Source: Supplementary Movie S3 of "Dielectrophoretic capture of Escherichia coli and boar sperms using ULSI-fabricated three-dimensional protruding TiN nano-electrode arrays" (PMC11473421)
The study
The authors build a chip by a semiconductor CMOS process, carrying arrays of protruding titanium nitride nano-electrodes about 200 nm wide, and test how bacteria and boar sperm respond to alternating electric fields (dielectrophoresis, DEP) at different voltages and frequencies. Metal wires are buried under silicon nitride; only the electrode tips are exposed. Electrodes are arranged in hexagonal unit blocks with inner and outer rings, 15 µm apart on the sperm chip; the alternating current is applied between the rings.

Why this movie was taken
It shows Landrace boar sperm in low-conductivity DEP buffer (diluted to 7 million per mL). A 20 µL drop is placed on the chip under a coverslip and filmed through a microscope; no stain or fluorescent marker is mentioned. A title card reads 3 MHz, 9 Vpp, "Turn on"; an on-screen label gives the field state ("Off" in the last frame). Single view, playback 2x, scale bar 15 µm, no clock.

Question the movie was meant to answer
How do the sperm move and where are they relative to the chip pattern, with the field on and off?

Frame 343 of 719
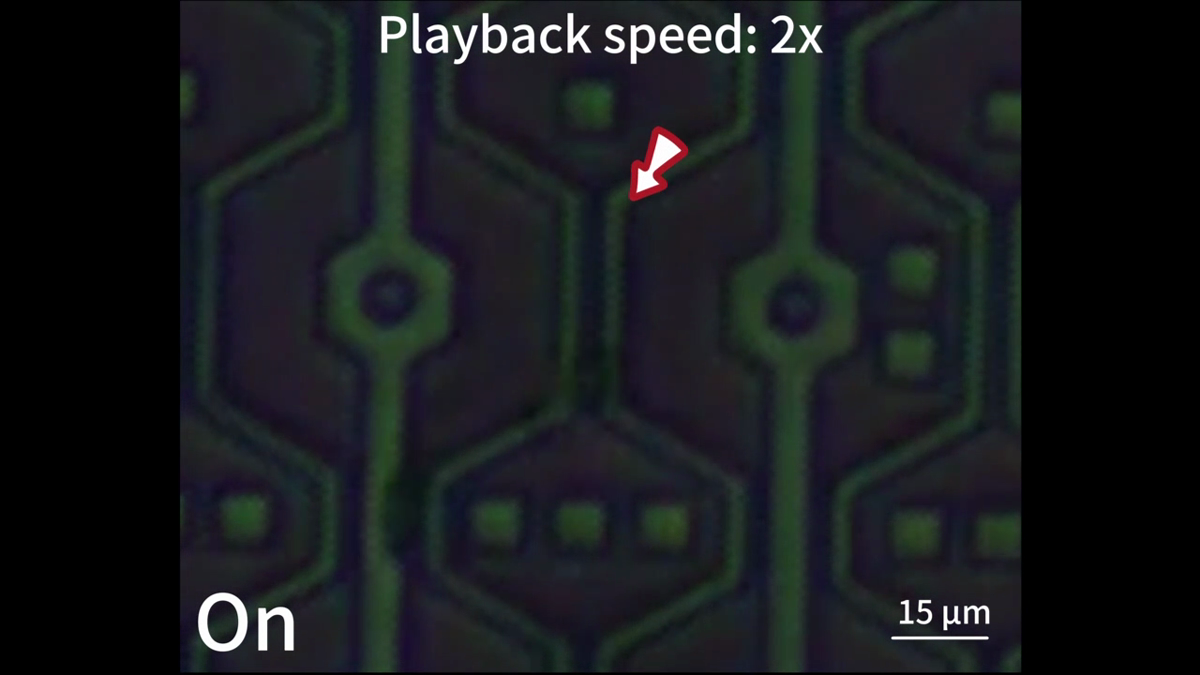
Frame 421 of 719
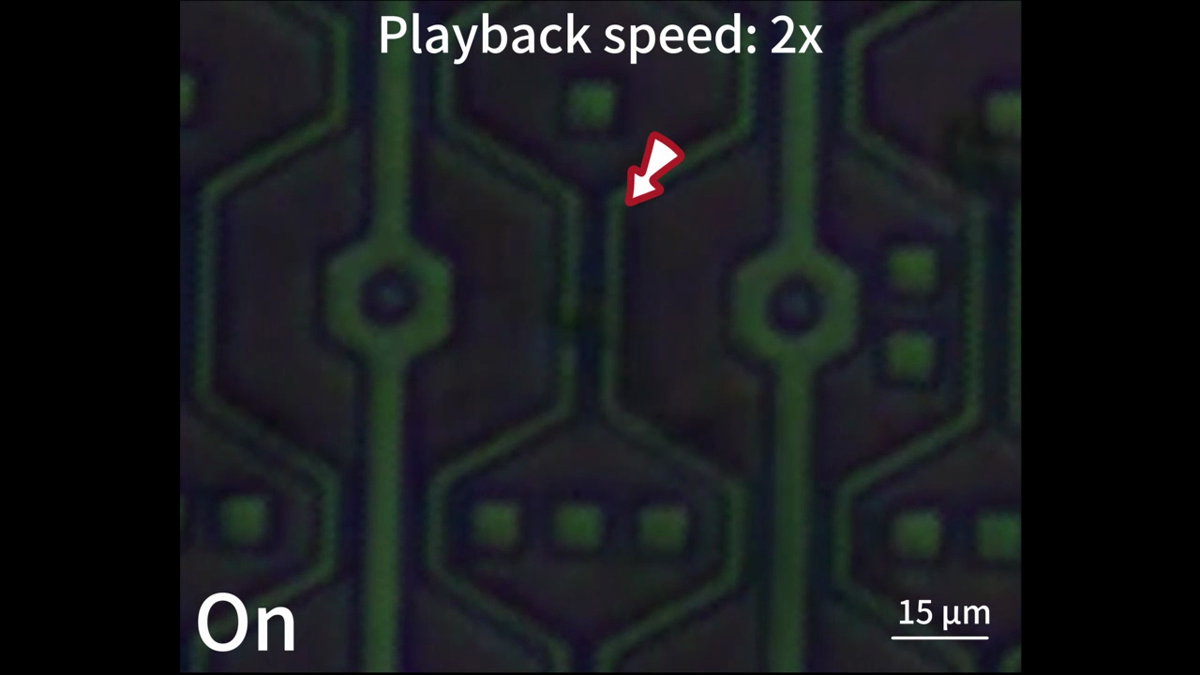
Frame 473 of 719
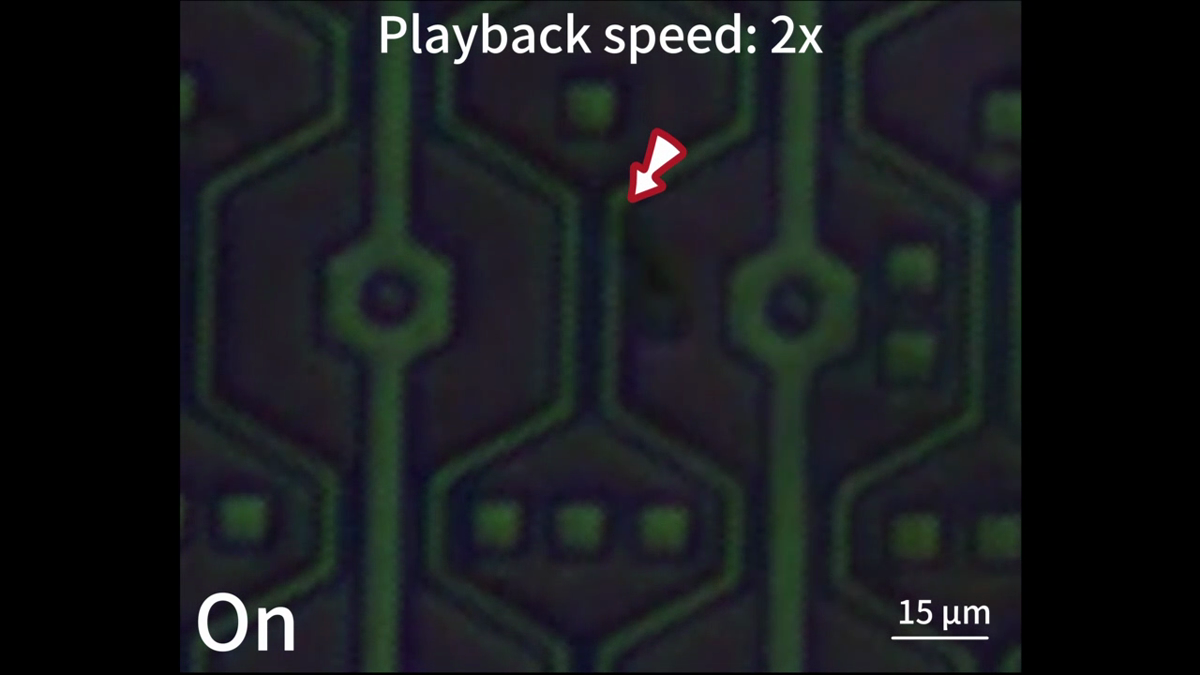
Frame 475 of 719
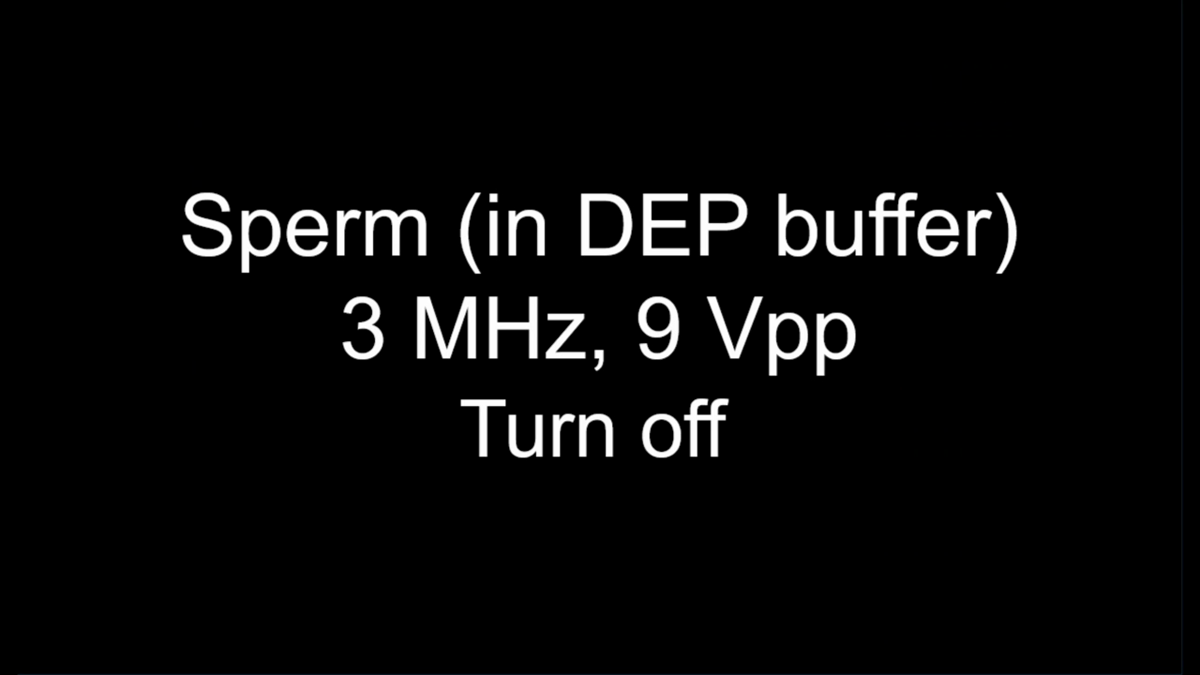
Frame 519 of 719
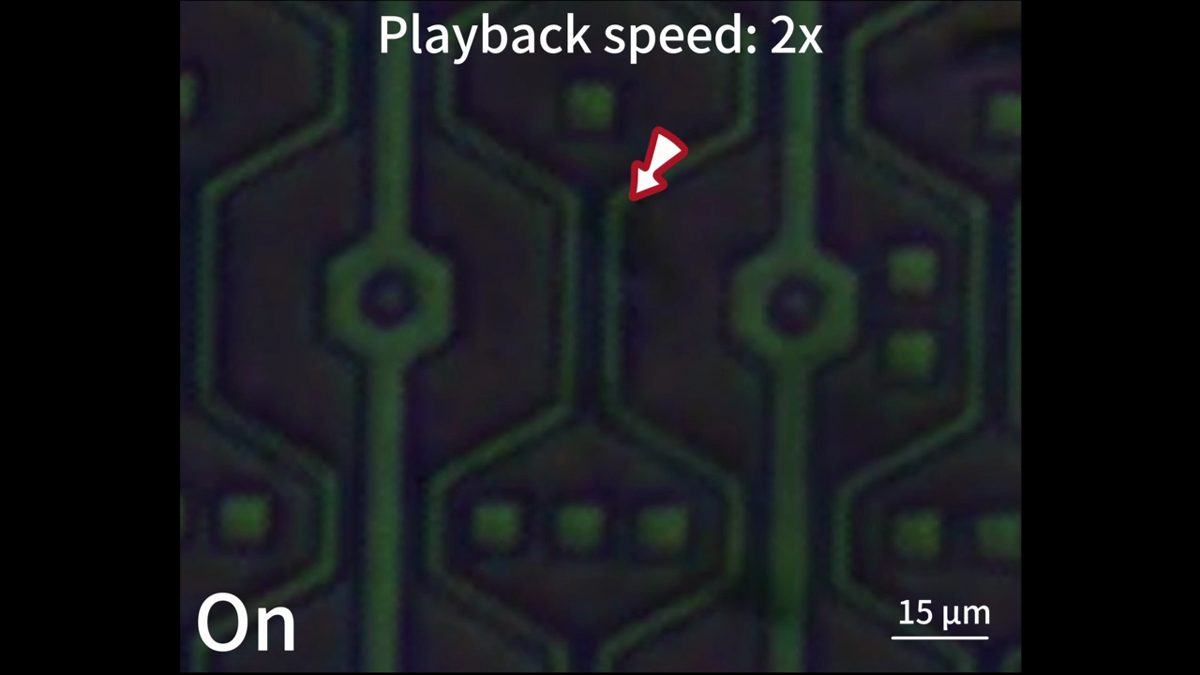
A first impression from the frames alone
Marked sperm pivots about its denser end while its flagellum sweeps round. Seen: the denser end, probably the head, keeps within about 5 µm of the ring border while a thinner extension points toward the left inner ring, then the right inner ring, then up past the corner. Similar turning appears at 359-391. Known: at MHz frequencies in dilute buffer, an intact cell is expected to be drawn to strong field. Inference: the head may be held by the tips while the still-beating tail turns the cell, so capture would be a soft pivot instead of arrest. One uncertainly tracked cell, plus a comparable hover before the field, keeps this open.

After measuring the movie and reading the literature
Boar sperm turns about its head near electrodes
With the field on, one boar sperm kept its head near an electrode wire while its tail turned about two full circles in one direction, but the head left the wire before the field was labelled off, so the movie does not show that the field was holding it.

What cannot be concluded comes first: this movie does not show that the electric field held the cell. It offers one sperm, one event, and no matched field-off control.

The motion itself is real. With the background subtracted, the marked boar sperm at frames 443-469 has a dark head and a thin tail that points left, then right, then up. The head lies within 5 µm of the right ring line in 14 of 16 frames and has left it in the last two.

The opening of the 'Turn off' clip is the same footage at half the speed: eight frames match almost perfectly. It is therefore not a repeat, and since both clips say '2x' no rate in seconds can be given. It does fill in missing phases. Hand-read tail angles go counter-clockwise for about two turns, one per 24 frames, and the images recur at that lag, which 0 of 2000 shuffles equalled. No such recurrence was found in the earlier field-on stretch, before the field, or after it.

Several results count against a field-made tether. The head moves about 8-10 µm off the wire from frame 575, while the label reads 'On' until 595. A pre-field cell gives as tight a window (3.5 against 3.4 µm rms), though it is partly cut by the frame edge. And the tracker yields 4.0-5.3 µm where there is no cell, so the confinement figure is weak evidence in either direction. In favour, the spot is a wire carrying electrode tips, and the cell spreads over a wider area after switch-off.

For this cell, the likeliest reading is that the head or neck was loosely held near the surface and the beating flagellum turned the body. Tethered mouse and human sperm do this without a field. Whether dielectrophoresis or brief adhesion did the holding is untested. An electrical torque is less likely, since the two-phase wiring makes no rotating field (inference), but it is not excluded.

The idea is already in print. The source paper says heads were captured while tails fluttered, and its Figure 1 draws this, though no turning is timed. The group's 2025 paper says captured sperm rotated within the active region and suggests electrical torque. The two other movies show bacteria. I score it low: a true observation of a published phenomenon, with its cause unsettled.

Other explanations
1. Electrical torque on an elongated cell, the authors' 2025 reading. For: they report captured sperm rotating; recurrence here was found only with the field on. Against: the two-phase supply makes no rotating field by design and should align rather than spin a long body (inference); a pre-field cell also turns by eye. About 12%.
2. Passing surface adhesion as the holder, without the field. For: known in mouse sperm; hold ends while the label says On. Against: it happens on the wire; adhesion was not tested. About 30% as the holder; overlaps with the best explanation.
3. Free tight circling near the surface with no hold. For: pre-field and Off cells also turn, and the measured confinement is barely better than the tracker's empty-spot value. Against: about two turns beside one wire segment. About 15%.
4. Artefact of compression or swapped cells. Against: tail direction progresses in order in the finer replay, and contrast is well above empty spots. About 3%.

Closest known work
Nearest: PMC11983159 (opened), same group, TiN nano-electrode chip, sperm at 3 MHz and 9 Vpp. Captured sperm 'rotated within the dielectrophoretic active region' and were limited to a region, not immobilised; vigorous ones escape; the head is more affected. Same phenomenon. It suggests dielectrophoretic torque; no angle or period in the passages read, and its movies were not available.
PMC4354980 (opened by keyword): mouse sperm tethered at the base of the head spin about the attachment, and can detach. Same motion; no field, other species.
PMC5680276 (opened by keyword): head-tethered human sperm revolve at 0-0.5 Hz, driven by the second harmonic of the beat. No field.
PMC11473421 (source, opened): head captured, tail fluttering.
Shuchat et al. 2019, head and tail dielectrophoresis: cited in checks, not found in a check, not opened.
What is left as new: only a turn-by-turn measurement for one cell, and the note that the hold ended before the Off label.

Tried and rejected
Second clip as an independent repeat: rejected, half-speed replay.
Head confinement radius as evidence for a hold: largely rejected. On 3.4 µm, pre-field cell 3.5 µm, empty spots 4.0-5.3 µm.
On against Off radius (3.4-3.6 against 7.0 µm rms): not used as proof, because the cell was already leaving before the Off label.
Early-On windows of 2.1-3.2 µm: not used, the tracked objects were not verified as cells.
Angular kymograph about the tracked head: too blurred, and the arrow hides the up-right sector.
24-frame recurrence in pre-field, Off and 351-441 stretches: not found. These cells also translate and some stretches are short, so absence of turning is not shown. The test does find the turning visible at 523-575.

